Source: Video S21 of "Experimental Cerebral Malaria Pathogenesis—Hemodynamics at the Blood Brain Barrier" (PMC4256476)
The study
The authors use intravital confocal microscopy through a craniotomy, plus flow cytometry, to compare blood cells and vessel walls in the brain cortex of anaesthetised young CBA/CaJ mice. Mice infected with Plasmodium berghei ANKA (PbA), which can develop experimental cerebral malaria (ECM), are compared with P. yoelii 17XL-infected mice, which reach high parasitemia without neurological signs, and with uninfected mice.

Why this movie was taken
It belongs to the part on platelets in cortical microvessels. It shows a PbA-infected mouse at the time of ECM, injected intravenously with eFluor 450-conjugated anti-CD41, which labels platelets (blue). The caption names a postcapillary venule. Red is not explained in the caption; it is presumably Evans blue dye, used throughout the study to show the vessel lumen, with unlabelled blood cells dark. Three panels: left, merge; middle and right, apparently the red and blue channels alone in grey. 50 frames; the printed clock runs from 0.00 to 156.80 (about 3.2 per frame), unit not printed, probably seconds. Scale bar 20 µm.

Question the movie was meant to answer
Where are the labelled platelets in this vessel, how are they arranged, and what do they do over time?

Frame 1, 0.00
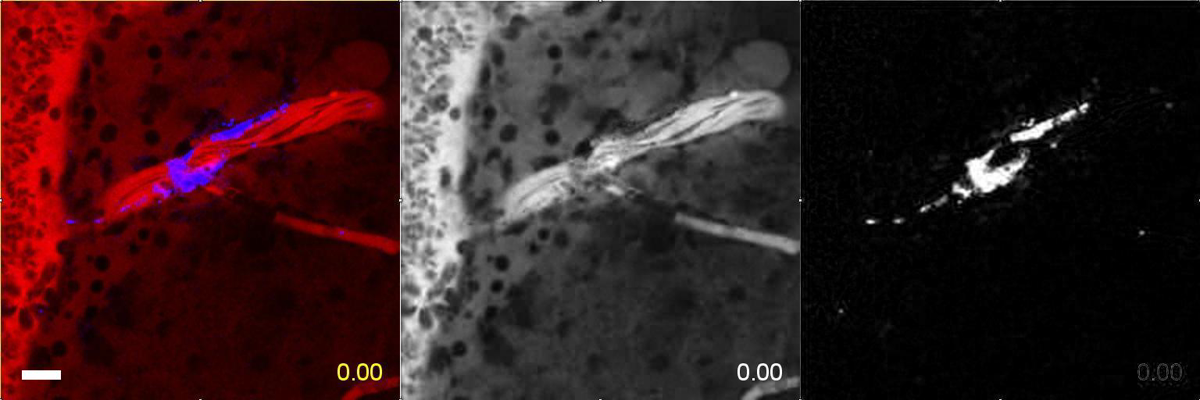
The system is a postcapillary venule in the brain cortex of a mouse with ECM, where blood leaves the capillaries in slow flow past an endothelium that leukocytes readily adhere to. Healthy endothelium keeps platelets from sticking, so they pass singly and quickly. In PbA-infected mice the brain endothelium raises P-selectin and ICAM-1, and adherent platelets gather in surface venules (PMC3118350); von Willebrand factor could also capture them. Anti-CD41 binds integrin αIIb on platelets, so it shows where they are but not, by itself, whether they are activated. The movie tests whether they are held here and for how long.

Platelets have already accumulated. A CD41-bright mass about 36 µm long and 19 µm wide, far larger than one platelet, lies along one wall near a thin side branch, and a lobe of it reaches across the lumen. More platelets line the opposite wall beyond it, and a string of small deposits runs from the mass toward the large, cell-packed space, probably a bigger vein. Plasma dye still fills the venule on both sides, and lengthwise dark streaks are probably blood cells smeared by motion during the scan, so the mass seems not to block it completely. Dye also surrounds dark, rounded cell bodies in the tissue, consistent with a leaky barrier, though one frame cannot date that leak. Firm attachment also needs later frames.

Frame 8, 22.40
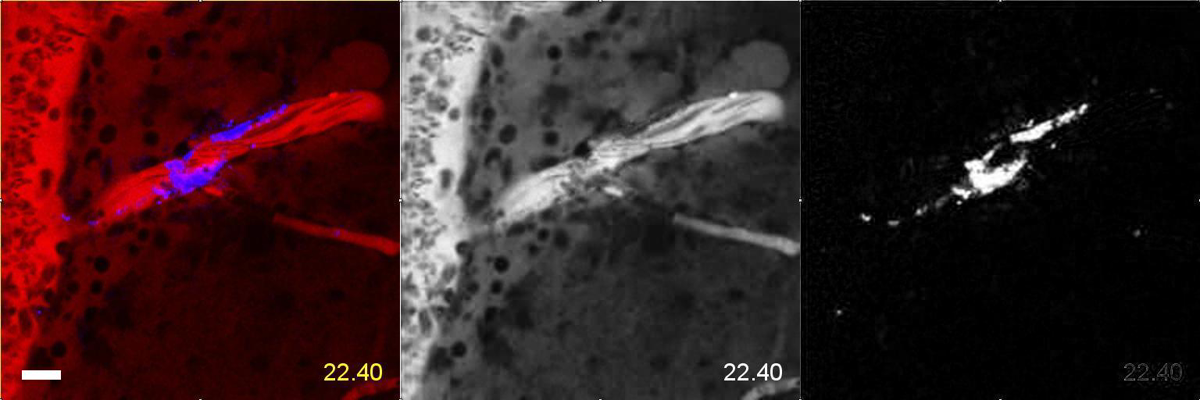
The platelets are held firmly while blood keeps moving past them. The CD41-bright mass, the wall-lining patch and the string toward the larger vessel keep their places for about 22 clock units, with only slight changes in outline that tissue movement or a shifting focal plane could explain. Meanwhile the dark blood-cell streaks beside them rearrange in every frame, which supports the earlier reading that the mass narrows the venule without closing it. Holding against this flow needs adhesion to the wall and between platelets, probably through von Willebrand factor, P-selectin or fibrinogen bridging, though none of these is labelled. No clear growth or shedding is visible, so the deposit looks established.

The thin side branch differs: its lumen holds dye but shows few dark cell streaks, and a small CD41 spot stays almost in place there. Few red cells probably enter it, perhaps because flow is slow or obstructed. Several rounded, unlabelled cells at the large vessel's edge also stay put and may be adherent or perivascular leukocytes.

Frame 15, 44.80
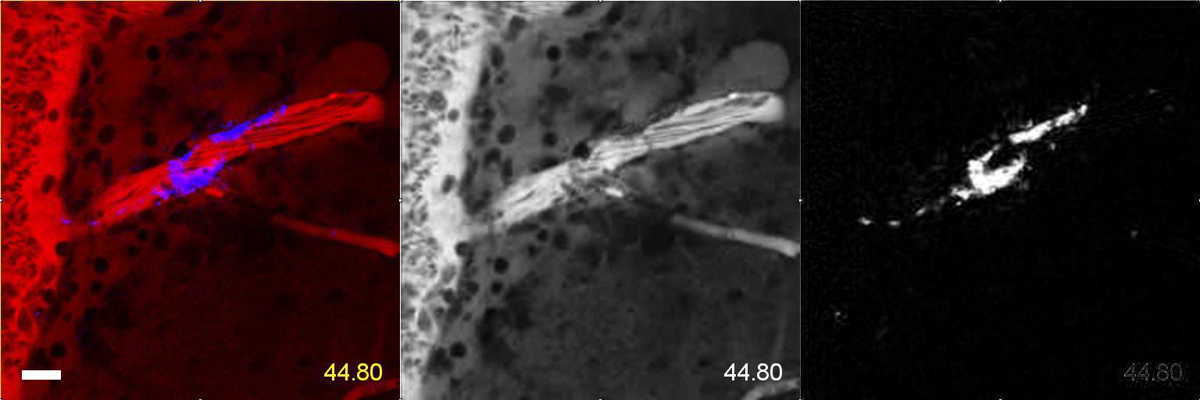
The main platelet deposit is neither growing nor breaking up: capture and loss are either very low or balanced, and the bonds holding it resist the flow. The CD41-bright mass covers about 390 µm² in this plane, as at the start, and the wall-lining patch is equally steady. The string is held more loosely: its outermost spot, at the junction with the large vessel, swings by 3 to 4 µm and back while its neighbour stays about 15 µm behind it, as platelets on a flexible tether would. Fine dark blood-cell streaks keep rearranging on both sides of the mass, so blood still passes through the remaining lumen. Individual cells cannot be followed at this frame interval, so flow speed and direction remain open.

In the large vessel, red cells change position in every frame, but a few rounded cells hold still in or beside the plasma-rich layer along its edge, one roughly 10 µm across. That size and persistence strengthen the case for adherent leukocytes, at least for those surrounded by plasma dye. Most lack obvious CD41 signal, but one platelet-sized CD41 spot stays fixed beside a group of rounded cells farther along the edge, so platelets can be held there too. The side-branch CD41 spot also stays in place, though its brightness varies.

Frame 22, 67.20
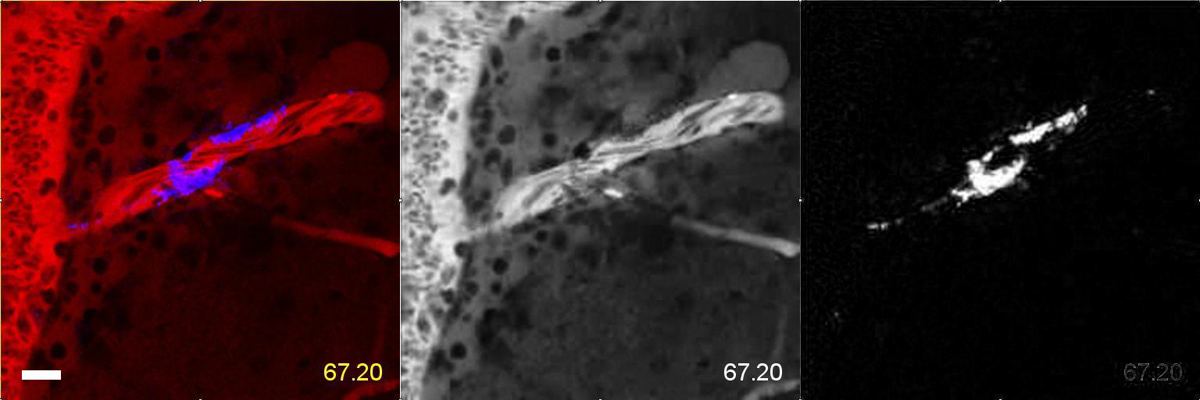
Part of the platelet string slides toward the large vessel, and blood in the venule has probably slowed. Until 44.80 two CD41 spots sit about 15 µm apart near the junction. At 48.00 the inner one lies about 9 µm closer to the outer one, leaving a faint remnant behind, and the pair then stays together to 67.20. The stretch of string nearer the mass dims over the same frames, through platelet loss or a shifting focal plane. A weak bond giving way, with the platelets caught again on a tether or on their neighbours, would explain the jump; its direction suggests that the venule drains into the large vessel. The mass and the wall patch do not move or enlarge.

Blood cells leave long, fine streaks up to 44.80, but from 48.00 the streaks become shorter, thicker and more oblique, first at the blunt far end, and they stay so to 67.20. A cell moving more slowly is smeared less during the scan, so reduced velocity fits, although fewer cells entering could contribute. The streaks still change between frames, so flow has not stopped. A change in driving pressure or in resistance elsewhere is a possible cause. The side-branch CD41 spot fades to barely detectable after 54.40: its platelets may have detached or left the focal plane, since the branch dims too. A leukocyte-like cell at the large vessel's edge, elongated along the flow earlier, tilts while staying attached.

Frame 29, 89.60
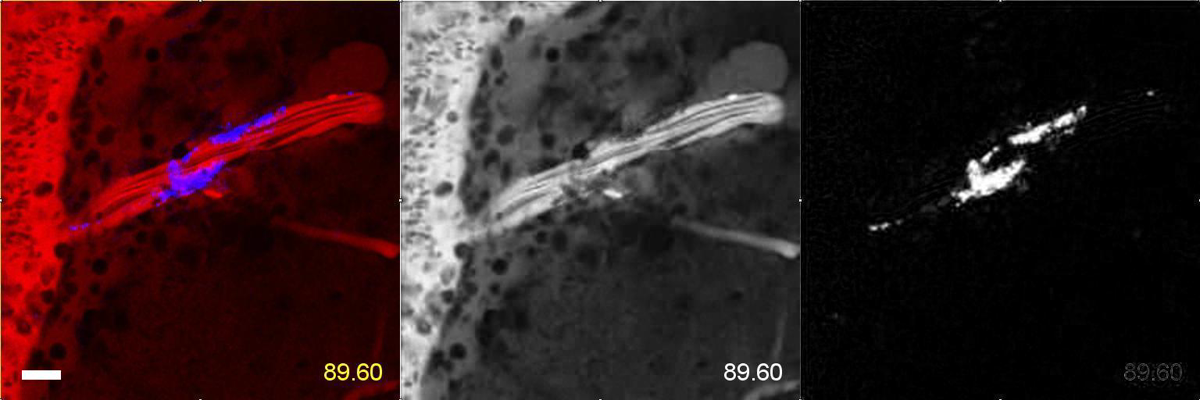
Blood flow in the venule has probably recovered, so the earlier slowing looks temporary. Through 80.00 the blood cells still leave short, thick, oblique streaks toward the blunt far end. By 83.20 the streaks are longer and finer, and by 89.60 they run nearly parallel to the walls, as expected when faster cells are smeared further during each scan. A change in the number of passing cells could contribute; a steady focal drift would not reverse in this way.

The CD41-bright mass, the wall patch and the paired spots of the string keep their arrangement throughout. Flow thus appears to rise without platelets visibly leaving, which favours a change in pressure or resistance elsewhere over clearing of this deposit, and shows that its adhesion tolerates the variation.

In the large vessel, one large rounded cell that was distinct at 67.20 pales after 70.40, but a mottled grey area of the same size remains in its place, so it has more likely left the focal plane than detached. Nearer the junction, an attached leukocyte-like cell that earlier lay along the flow (about 13 by 6 µm) now lies across it (about 11 by 7 µm). A crawling or reshaping leukocyte would turn like this, although a changing optical section through it could look similar. A smaller rounded cell beside them holds still.

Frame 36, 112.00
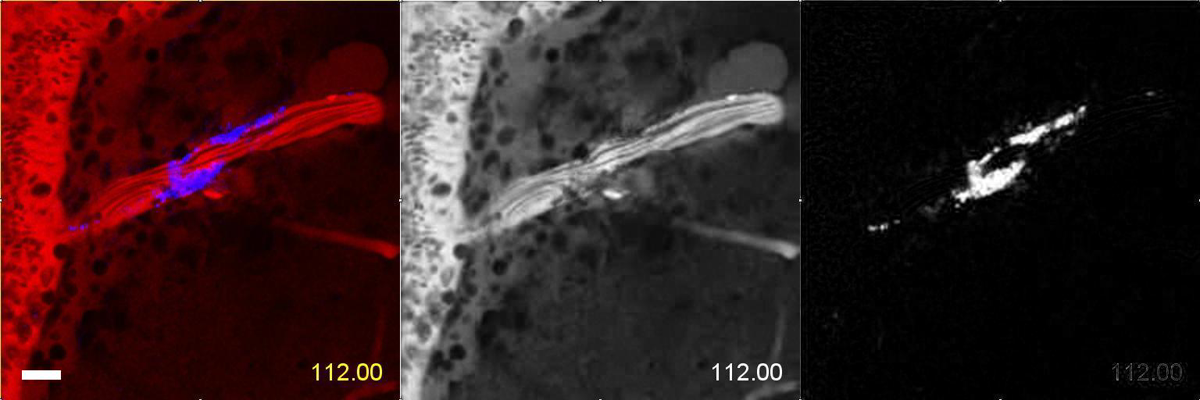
Blood flow through the venule probably dips and recovers a second time, which suggests it fluctuates rather than having slowed just once. The blood cells leave long, fine streaks at 89.60 and 92.80, shorter and thicker ones from about 96.00 to 105.60, and fine, nearly parallel ones again at 108.80 and 112.00. Fewer passing cells or a focal shift could contribute. Arteriolar tone, breathing or brief hold-ups elsewhere in the network could drive such swings, but none is measured here.

The platelet mass, wall patch and string keep their positions through the cycle, so their adhesion again outlasts the changes in flow. A faint CD41 signal between the mass and the string varies in strength. It could be loosely held platelets or the edge of the deposit moving through focus, so it is not clear growth.

Several rounded cells at the large vessel's edge stay fixed while red cells rearrange beside them, which supports firm adhesion of those leukocyte-like cells.

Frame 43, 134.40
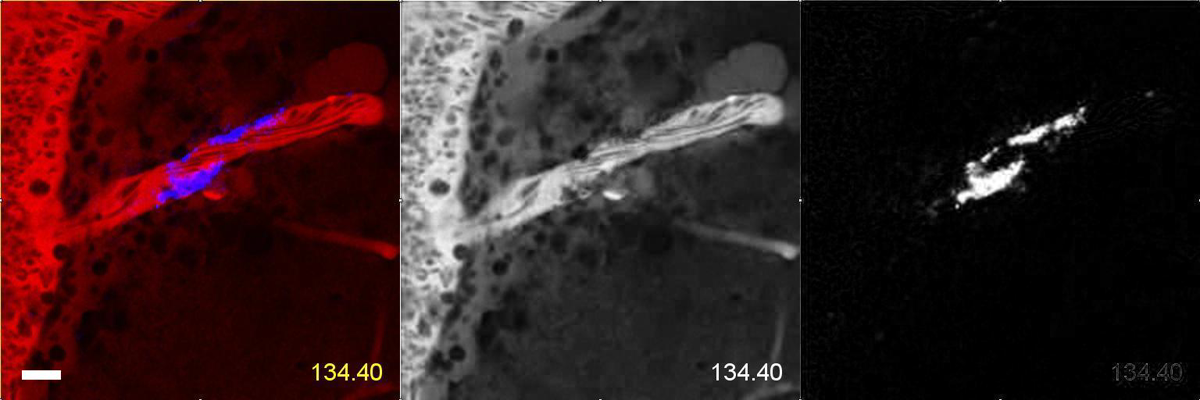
Platelets have now broken away from the deposit. The pair of CD41 spots at the outer end of the string, at the junction with the large vessel, is still there at 118.40 but gone by 121.60, and it does not return by 134.40. Cells beside the junction stay sharp, so loss through refocusing is unlikely. At 121.60 an elongated CD41 signal about 8 µm long appears in the large vessel nearly 70 µm away, in that frame only. Smaller CD41 signals cross the large vessel in other frames, so circulating platelets are a possible source, but this is the largest such signal so far and its total brightness nearly matches the lost pair. It is therefore probably the released fragment carried off, which fits drainage from the venule into the large vessel.

The main mass and wall patch hold, though the mass looks slightly smaller from about 124.80. The outer string, which had already slipped once, was the weakly held part; fewer platelet-platelet contacts or weaker wall bonds could explain this. Faint CD41 signal remains between the mass and the vacated stretch. Blood-cell streaks are long and fine at 121.60 and 124.80 and become thicker and more oblique from 128.00, so flow probably slowed again soon after the loss.

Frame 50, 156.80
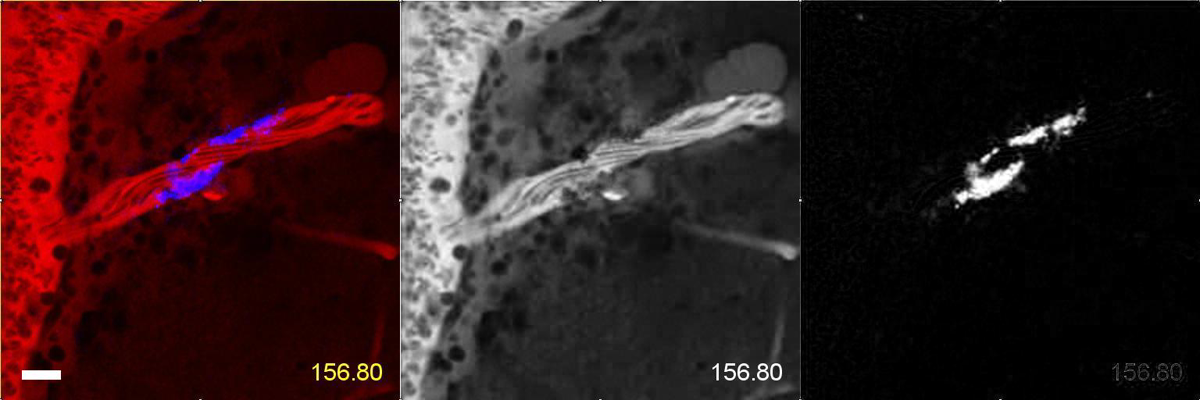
The platelet deposit ends the movie as a stable, non-occluding aggregate, and the platelets lost earlier are not replaced. The CD41-bright mass and wall patch hold to 156.80, while the stretch near the large vessel that shed its spots stays without any lasting CD41 signal. New capture there is therefore not detectable over about 35 clock units, perhaps because few platelets arrive or that endothelium binds them poorly. The mass covers slightly less area than before the loss, and the lobe that bridged toward the wall patch is now a row of separate spots; minor shedding or focal drift could explain both.

Blood cells still pass through this gap, leaving fine, continuous streaks between the two deposits, where the narrowed lumen may speed them up. Elsewhere in the venule the streaks remain mostly short, thick and oblique, as they have been since 128.00, with only brief, partial realignment. Flow has therefore probably stayed slow to the end instead of recovering fully.

In the large vessel, a rounded cell about 11 by 8 µm and a smaller one stay fixed while red cells rearrange around them, which fits firmly adherent leukocytes. Dye in the tissue fades slightly and does not rise, so no new leakage is evident in this plane and the leak's timing remains unresolved.

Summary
In this mouse with ECM, platelets are held in a brain venule while blood keeps flowing past them. Anti-CD41 shows a mass about 36 by 19 µm on one wall, a patch along the opposite wall and a thin string toward the larger vessel, all present at 0.00. Persistence of the mass and patch against flow implies adhesion to the wall and between platelets. In other settings von Willebrand factor, P-selectin and fibrinogen provide it, but none is labelled here. The string is weaker: one of its spots slides about 9 µm toward the large vessel at 48.00, and the outer pair disappears between 118.40 and 121.60 and is not replaced. Blood-cell streaks suggest slower flow from about 48 to 80 and 96 to 106, each followed by recovery, and again from 128 to the end. The mass covers roughly 8% less area after the loss, and its lobe toward the patch becomes a row of spots; slight platelet loss or focal drift could explain this. Streaks still pass between the deposits, so the aggregate narrows the venule without closing it.

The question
The movie answers this partly. The location and arrangement are clear: labelled platelets form a clustered mass, a wall patch and a string inside the venule, with small spots in the side branch and at the large vessel's edge (0.00, 44.80). Over time most remain attached without net growth (0.00 to 156.80), while the string slips at 48.00 and loses its outer end by 121.60. An elongated CD41 signal in the large vessel at 121.60 is probably that fragment: it is the largest of the passing signals and about as bright in total as what was lost. In the same study's P. yoelii movie (S22), labelled platelets pass without arrest, and in another PbA mouse (S20) similar clusters carry P-selectin. This movie itself cannot show how the deposit began, whether these platelets are activated, what holds them, or whether they damage the vessel. One focal plane also limits judgement about three-dimensional size.

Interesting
First, flow appears to swing repeatedly. The second swing has no matching platelet change, but the first begins as the string slips and the third soon after it is lost, so chance and a link both remain possible. Upstream tone or intermittent capillary blockage could control flow here. Confidence is moderate to high that streaks change, since both stretches of the venule change together, but lower that speed does; fast line scans with arteriolar diameter and breathing recordings would test it.

Second, the outer platelets move and leave while the mass stays. Swinging by a few micrometres, then sliding, then leaving together suggests a flexible tether, perhaps von Willebrand factor, whose plasma level rises in severe human malaria (PMC2652105). Confidence is high for the slide and the loss, low for the tether. Labelling von Willebrand factor, or cleaving it with ADAMTS13, would test this. The side branch beside the mass also dims steadily, but other small vessels brighten meanwhile, so focal drift is the likelier cause than obstruction; the dye-bright pocket near its mouth is present from the start.

Third, most rounded, unlabelled cells fixed at the large vessel's edge have no evident CD41 signal, although one platelet-sized spot sits beside a group of them. One attached cell turns from lying along the flow to lying across it between about 45 and 87, as a crawling leukocyte might. Leukocyte adhesion may not require visible platelet cover. Confidence is moderate for those within plasma dye, since others may be perivascular. Labelling CD45 and endothelium, then depleting platelets, would test this.

